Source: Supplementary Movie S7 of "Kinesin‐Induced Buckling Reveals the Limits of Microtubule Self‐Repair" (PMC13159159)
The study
The authors rebuild motor-driven microtubule bending from purified parts, without cells, and test how mechanical load affects the microtubule lattice and its repair by free tubulin.

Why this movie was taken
It belongs to the experiments that follow microtubules under motor load. Microtubules of fluorescent calf-brain tubulin (magenta) have a GDP lattice (about 12% labelled) between a stabilised seed and cap (40% labelled). The biotinylated seed (minus end) is fixed to a streptavidin surface that also carries human kinesin-1-GFP; ATP lets the motors push the shaft. The legend states 5 µM unlabelled free tubulin; the main text also cites this movie for a condition without tubulin, so this is unsure for individual clips. Imaged at 37°C. The file appears to join several clips: the scale bar is 5 µm in the first frame and 2 µm in the last, so the printed clock (0.0 s first, 70.2 s last) probably restarts. Usual frame interval 0.6 s; playback 20 fps.

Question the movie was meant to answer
What happens to the shape and state of anchored microtubules over time while kinesin acts on them?

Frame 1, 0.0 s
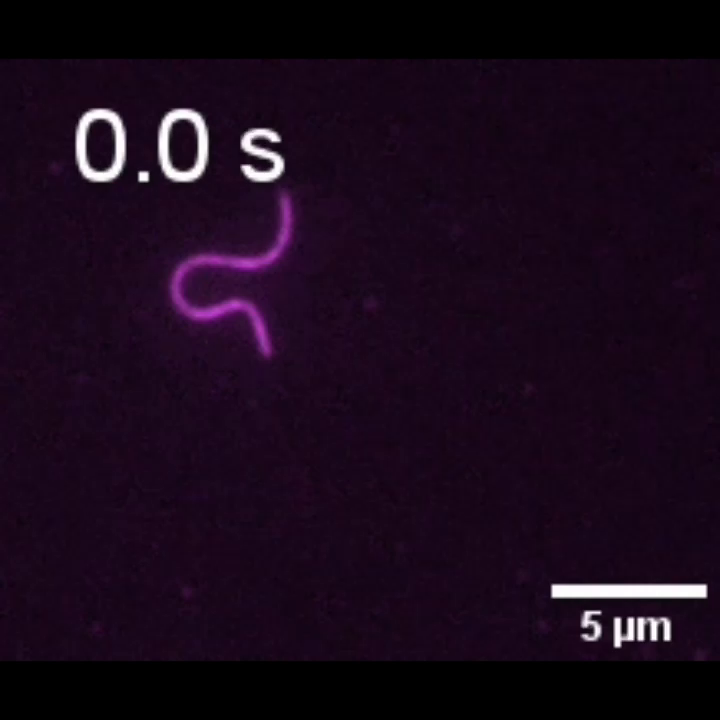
This is motor-driven buckling reduced to a few purified parts. Kinesin-1 held on a surface uses ATP to step toward a microtubule's plus end; because the motors cannot travel, they drive the shaft the opposite way, minus end first. Here the biotinylated minus-end seed is fixed, so the shaft has nowhere to go and is compressed against its anchor. The stabilised seed and cap protect the ends of the GDP lattice, which would otherwise depolymerise, so the shaft can be tested for how it bends, whether it loses tubulin or breaks and, if free tubulin is present, whether it is repaired.

The microtubule is already under strong load. Its roughly 11 µm contour is thrown into a hairpin about 1 µm in radius, with opposite bends on either side. Microtubules have persistence lengths of millimetres in other work, so thermal motion could not fold one this tightly; motors pushing and pinning it at several points probably do. The tubulin signal runs unbroken from end to end, so there is no visible break, although losses of a few dimers would be below optical resolution. The more heavily labelled seed and cap do not stand out clearly, so I cannot yet tell which end is anchored.

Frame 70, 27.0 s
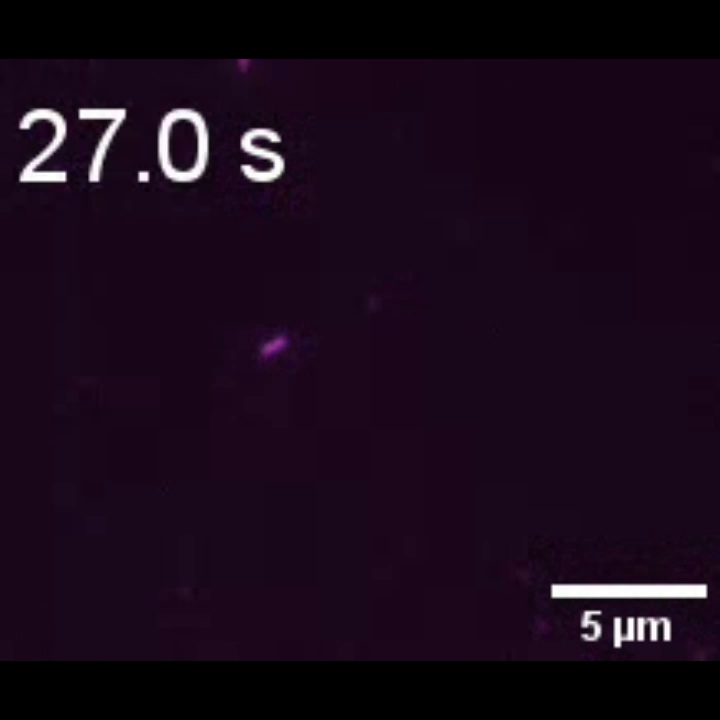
The motors drive the shaft until it breaks apart. One end stays in place while everything else moves, which identifies the anchored seed. The shaft refolds about this pivot within seconds, reversing its hairpin and then forming an S, probably because kinesins keep binding, pushing and releasing at different points. Its visible contour falls from about 10 µm at 2.4 s to 8–8.5 µm at 15.0 s with no gap, so its free end may already be losing tubulin.

By 15.0 s the bending is concentrated into two sharp corners, one just beside the anchor and one at the next crest. At 15.9 s the shaft has separated at both, leaving a stub and straight fragments of about 2 and 5 µm. Breaking where curvature was highest suggests strain-driven failure, and the straightening shows that the bending was largely elastic.

The longer fragment glides away at roughly 0.8–1 µm/s, its rear end catching up on its front as it shortens to about 4 µm by 20.7 s. The shorter piece, which has no cap or seed, also glides but shrinks from 2.0 to 0.8 µm by 21.6 s and is gone by 23.1 s, as expected of GDP lattice depolymerising from unprotected ends. The stub, about 0.9 µm, is probably mostly stabilised seed and shows no regrowth.

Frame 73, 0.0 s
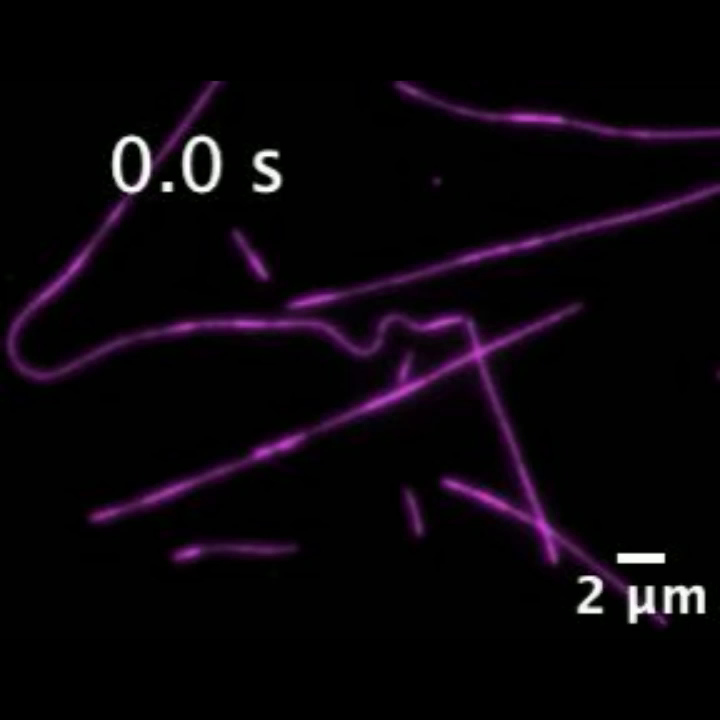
In the first clip, the last frame at 27.9 s shows the anchored stub unchanged, so the seed holds with no visible regrowth. The last trace of the gliding fragment has gone, as expected if it left the field. The clock then restarts on a different field, so these microtubules are not descendants of that stub.

Here one very long microtubule, over 30 µm if it is a single filament, turns through a hairpin about 1–1.5 µm in radius. Farther along, it is crumpled into tight waves next to a brighter segment. If that segment is the anchored seed, the waves fit kinesins driving the shaft minus end first into it, with nearby motors confining the buckle. The sharp corner beyond may be a kink or simply another microtubule's end.

Neighbouring filaments are nearly straight, so load appears uneven. Bright stretches could be seeds, caps or overlaps. The 1–2 µm pieces may be seeds or earlier fragments; no break is seen yet.

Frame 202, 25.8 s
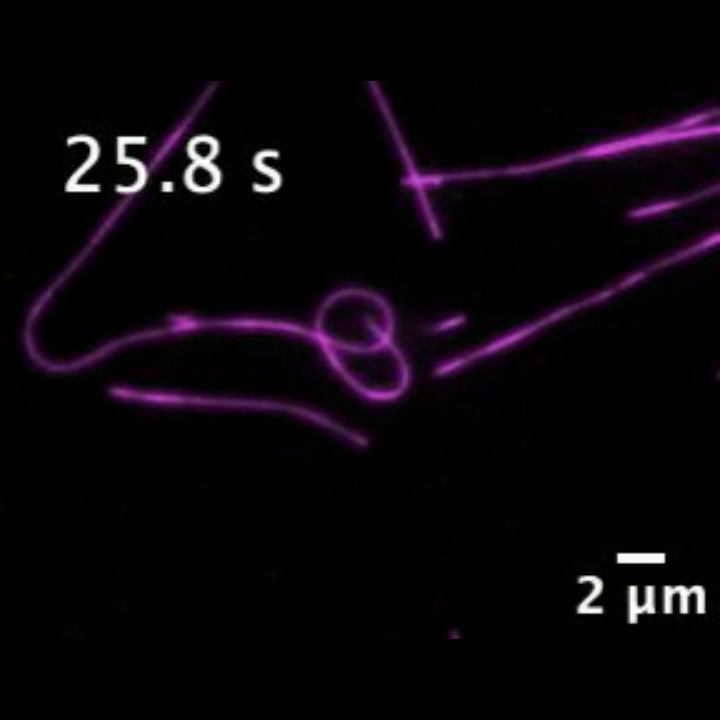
Kinesins keep feeding shaft toward a fixed seed, and the compressed microtubule coils up beside it. The bright segment holds its place while the hairpin arm slides along its own contour and the waves grow into a self-crossing loop, about 2 µm wide at 9.0 s and 3 µm by 21.6 s, with a second fold below. About 8–10 µm of shaft accumulates, roughly 0.4 µm/s. A gap in the arch at 4.5 s was probably shaft lifting out of focus to cross itself, since the connection is visible again at 9.0 s.

The stretch next to the seed is pressed into a deep, sharp fold by 24.6 s, and at 24.9 s it is suddenly missing. A stub of about 1.3 µm, probably mostly seed, remains, with an apparent free end inside the loop. A faint haze still spans the space between them, so the compressed stretch has probably popped up off the surface, although a break is possible. A passing microtubule touched the fold just before and may have added load.

The sharp corner at the start was only the end of another microtubule crossing the shaft. It and its straight neighbours glide at about 0.6 µm/s, so they are straight because they are unanchored.

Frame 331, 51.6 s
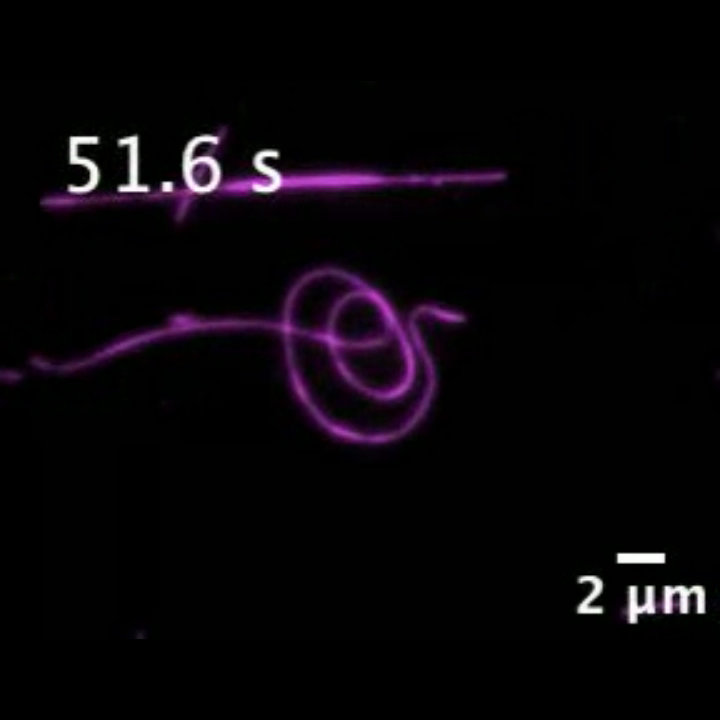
Kinesins continue to reel this microtubule toward its anchored seed, and the seed end diverts the incoming shaft into a widening coil. The trailing end, probably the capped plus end, slides down the arm and around the hairpin, giving up roughly 14 µm between 30.0 and 51.6 s. That is about 0.6 µm/s, close to the gliding neighbours, so bending resistance hardly slows the motors along the arm. The hairpin disappears as its last shaft passes through, leaving no lasting bend visible.

The stretch missing beside the stub comes back. Its edge advances slowly around the coil and is blurred at 39.0 s, then by 43.2 s about 10 µm of outer loop reaches the stub, too fast for gliding but expected if existing shaft settles back onto the surface. This supports a lifted stretch rather than a break; rejoining after breakage remains possible but less likely.

By 51.6 s the outer loop is about 6–7 µm across and an S-bend has formed beside the stub, so compression apparently still reaches the anchor. The innermost ring, where the arm enters the coil, has meanwhile tightened from about 1.5 to 1.2 µm in radius and still looks closed at 51.0 s. At 51.6 s the signal on its far side is weakening, which could be lifting or the start of a break.

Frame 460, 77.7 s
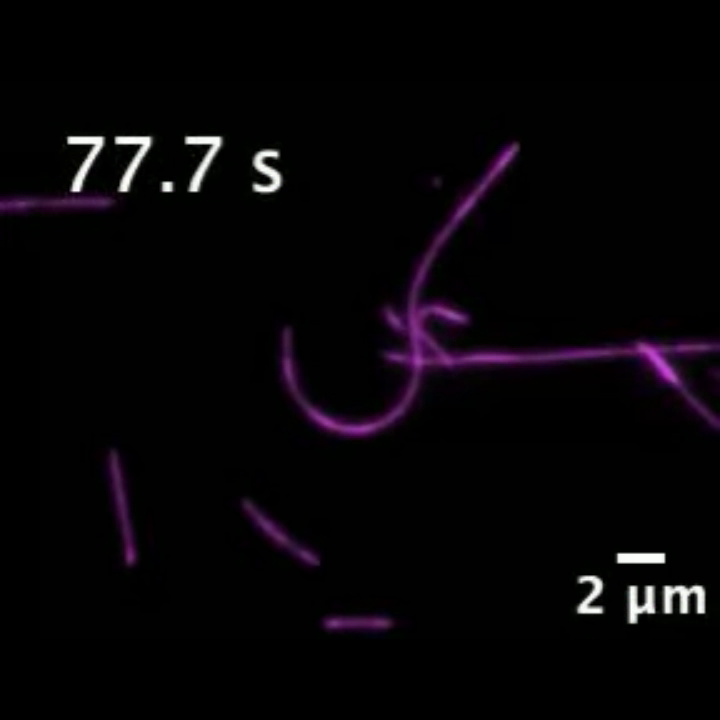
The coiled microtubule comes apart at two places. At 52.2 s the far side of the innermost ring, about 1.2 µm in radius, has opened, and the arm that fed it runs straight on across the coil. The shaft probably broke there, although the arm could have been a separate microtubule overlapping the coil. The arm, about 14 µm long, then glides away at about 0.6 µm/s. The coil's new trailing plus end unwinds at roughly 0.9 µm/s between 55 and 62 s, faster than gliding, so it may also be losing tubulin.

Compression still reaches the anchor. The S-bend next to the stub folds up by 60.0 s and becomes a tight self-crossing loop, roughly 0.8 µm in radius, by 64.5 s. Between 64.8 and 65.4 s that loop springs open into a free end, leaving a remnant of about 4–5 µm at the anchor. The sharpest bend, where lattice strain is highest, is the likely failure site, although a pre-existing defect could contribute.

Load is now relieved. The freed shaft, about 20 µm, glides with its new minus end leading at 0.5–0.6 µm/s and straightening, while its trailing end retraces the large loop slightly faster. No rapid shortening is evident from the new minus end; slow loss remains possible. Short pieces crossing the remnant cannot be assigned.

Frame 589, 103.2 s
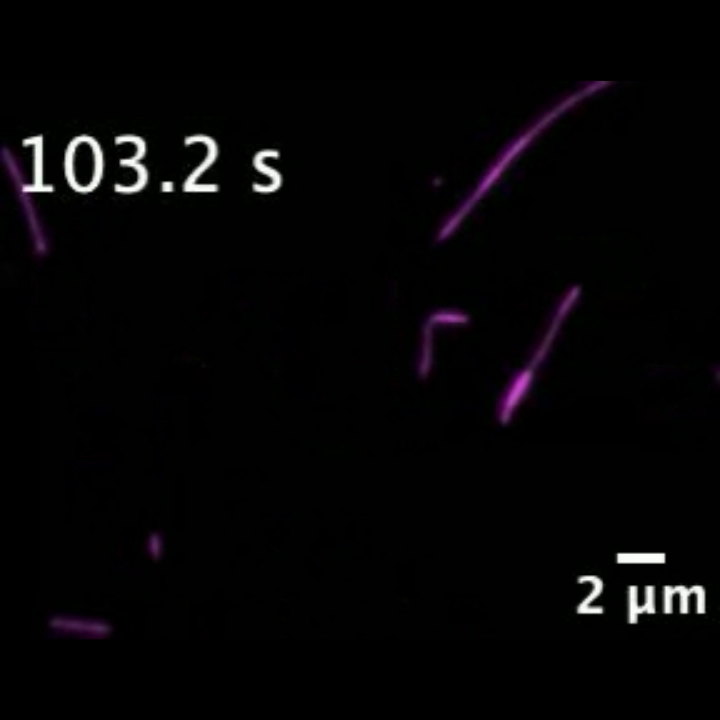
After breakage, kinesins whip the anchored remnant about instead of buckling it into loops. Its seed tip stays put while the seed swivels, and the attached shaft swings alongside the departing filament, then beneath the anchor, ending in a sharp corner. The anchor therefore probably acts as a pivot. The remnant stays near 4 µm, although other work would predict rapid loss from an exposed GDP plus end. Bound kinesins may stabilise it, or free tubulin may, if present; I see no clear regrowth.

The freed coil unwinds at about 0.6 µm/s and is leaving the field largely straightened, so its large curves were mostly elastic.

A neighbour about 6 µm long supports the polarity: its bright segment, probably the seed, lies near the leading end, as minus-end-first gliding predicts. Between 86.1 and 90.6 s that end turns sharply back; the shaft follows through a bend of roughly 1 µm radius, then straightens unbroken. Without an anchor, such bending is brief and compression need not accumulate.

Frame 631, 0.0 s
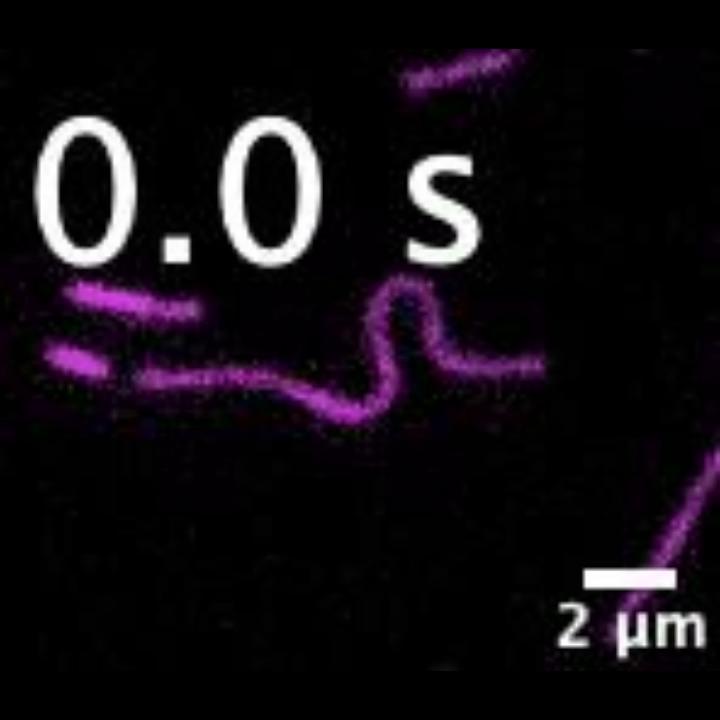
The anchored remnant breaks at its sharp corner, and the severed piece depolymerises. By 105.0 s the dim shaft has come away from the brighter seed, exactly where the two met at a sharp corner at 103.2 s. Strain at the seed–shaft junction probably broke it, as motors kept pulling the shaft around a fixed seed. The seed swings to a new angle and survives at about 1.3 µm, so it is the protected part.

The freed piece then slips past the seed with its newly broken end in front, as kinesin gliding predicts, and shrinks as it goes: about 2.4 µm at 103.2 s, 1.8 µm at 105.0 s, about 0.6 µm at 108.9 s, a faint dot at 110.1 s and nothing by 111.3 s. The loss, roughly 0.3–0.4 µm/s, fits GDP tubulin exposed without seed or cap; bound motors, and free tubulin if present, did not preserve it.

The clock then restarts on another field. Kinesins have probably buckled a roughly 13 µm microtubule into a hairpin about 0.6 µm in radius, with opposite bends beside it. A bright, seed-like segment lies almost in line with one end across a 0.7 µm gap. That could mean an existing break, a lifted stretch or an unrelated seed, so the anchor remains uncertain.

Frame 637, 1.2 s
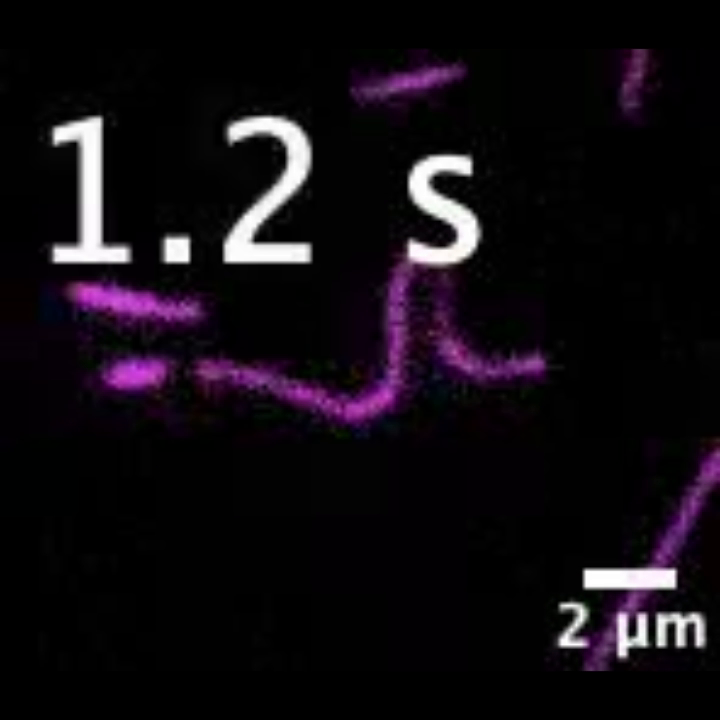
The kinesins are feeding this microtubule toward its opposite end, which stays put and now looks like the anchor, although it lacks the bright label expected of a seed. The shaft's near end advances about 1.3 µm in 1.2 s, roughly 1.1 µm/s and similar to the free neighbours. The hairpin takes up the added length by growing taller, though the clock text hides its crest.

Correction: the bright segment is not an anchored or unrelated seed, as I had considered. It moves with the shaft, keeping a gap of about 0.6 µm, so it is probably the stabilised cap at the trailing plus end. A dark but intact link, perhaps unlabelled tubulin, would explain the shared motion. Two broken pieces carried along the same path at the same speed would also fit, so repair cannot be claimed.

The nearby bright segment with a dim tail stays still, as expected of a seed holding a short remnant.

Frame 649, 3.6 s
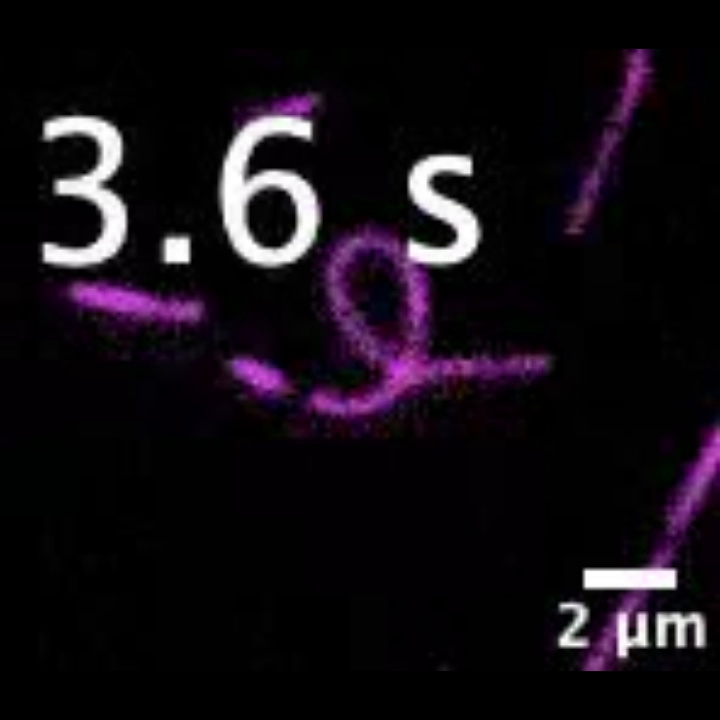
Kinesins keep driving the shaft into its anchored end, and the hairpin gives way to a self-crossing loop. The anchor holds while the near end advances about 2.5 µm in 2.4 s, again roughly 1.1 µm/s and close to the free neighbours, so compression still does not noticeably slow the motors.

The hairpin's arms close together at the base by 1.8 s and have crossed by 3.6 s, leaving a loop about 2 µm wide and 3 µm tall. One arm probably lifted over the other, as the returning arm is faint just beforehand. Crossing straightens the sharp counter-bend beside the anchor and opens the crest to a radius near 1 µm, so the lattice probably sheds some bending energy although more shaft is stored. No break is visible.

The bright segment tilts as it follows the shaft's path, its gap still about 0.5–0.6 µm. This favours a dim, intact link to a cap, without excluding two pieces. The nearby remnant neither shrinks nor regrows.

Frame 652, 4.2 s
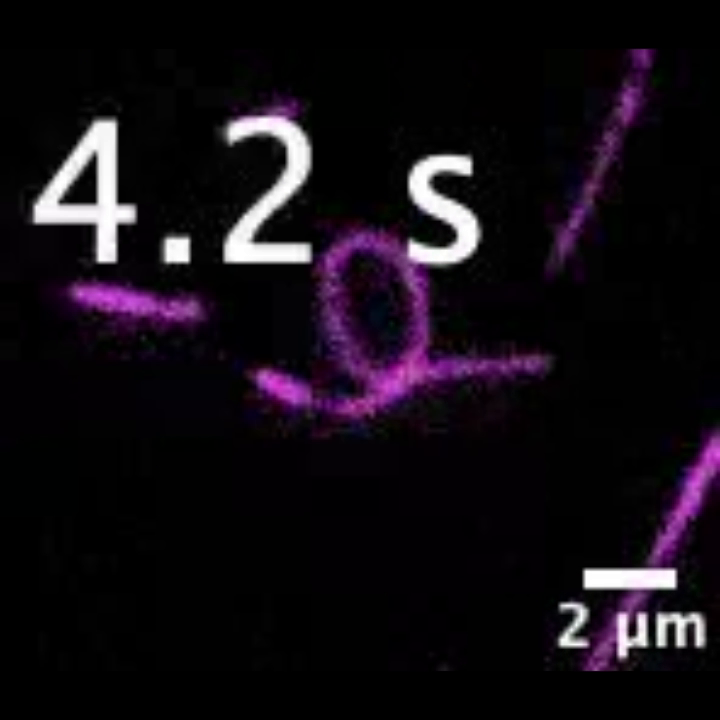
Kinesins keep driving the trailing end toward the anchor, and the new loop takes up the added shaft by rounding out. The bright, probable cap advances about 0.5 µm in 0.6 s while the anchored arm and its tip hold still. The loop's returning side bows outward, turning a pointed teardrop into an oval about 2.3 µm wide. This spreads curvature along more of the lattice and probably lowers the peak strain; no break is visible.

The link behind the cap has become clearer: the dark gap narrows by 3.9 s, and by 4.2 s a dim but continuous signal joins cap and shaft. This strengthens the case for one intact microtubule with a weakly labelled or previously lifted stretch, although two abutting ends remain possible. Repair would not explain the gain, because the free tubulin, if present, is unlabelled. The nearby remnant shows no clear loss or regrowth.

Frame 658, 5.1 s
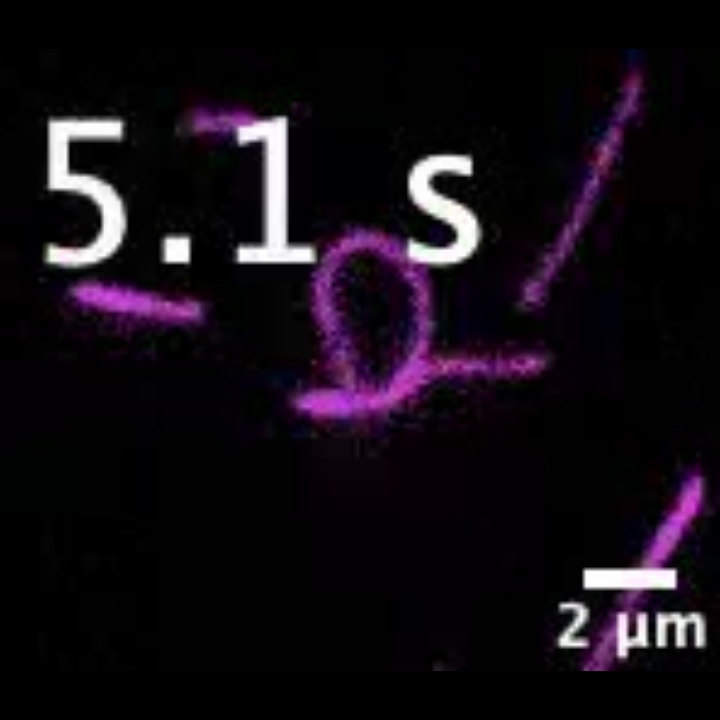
Kinesins are still feeding shaft into the anchored microtubule. The probable cap advances about 1.1–1.2 µm in 0.9 s, close to its free neighbours' speed, while the anchored arm's outer tip holds still. The loop widens slightly to about 2.6 µm, as expected if it stores the incoming shaft. Its returning side now descends more steeply to meet the shaft beside the cap, so to rejoin the anchored arm it probably bends sharply and runs along the incoming shaft. That would concentrate strain near the crossing. An arrow added by the authors at 4.8 s points near here, but overlap prevents me from distinguishing a sharp bend from a fresh break.

Correction: the continuous link I described at 4.2 s is less secure, because a dark gap of roughly 0.4 µm behind the cap is clear again at 4.8 s. By 5.1 s the cap has reached the crossing, where overlapping shaft could fill the gap, so this is not evidence of repair. The nearby remnant is unchanged.

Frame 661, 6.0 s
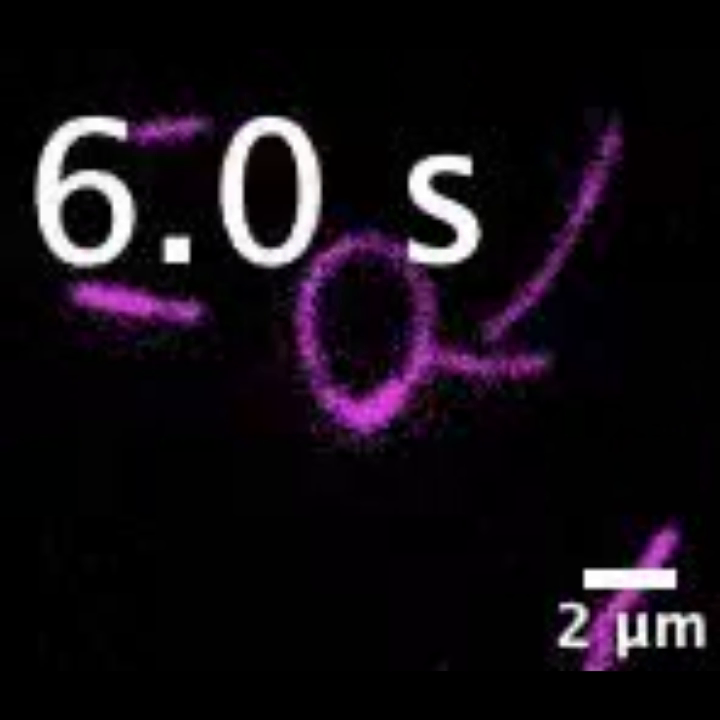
Kinesins have now drawn the trailing end almost entirely into the loop, so shaft is stored in a nearly closed ring about 2.8 µm wide and 4 µm tall. The probable cap's protruding tip advances about 0.4 µm by 5.4 s, and by 6.0 s it no longer projects beyond the loop; bright tubulin signal instead fills the ring's lower corner. The anchored arm's outer tip still holds.

The ring's far side bows outward and drops into that corner, where it probably turns sharply and runs beside the cap toward the anchored arm. This supports the bend I proposed earlier, with most curvature spread around the ring but strain concentrated at its base. Because cap and shaft overlap there, I cannot tell a continuous turn from a break with abutting ends, nor claim repair.

A free neighbour curves as it glides toward the anchored arm at about 1.2 µm/s, but does not visibly touch it. The nearby seed-like remnant shows no clear loss or regrowth.

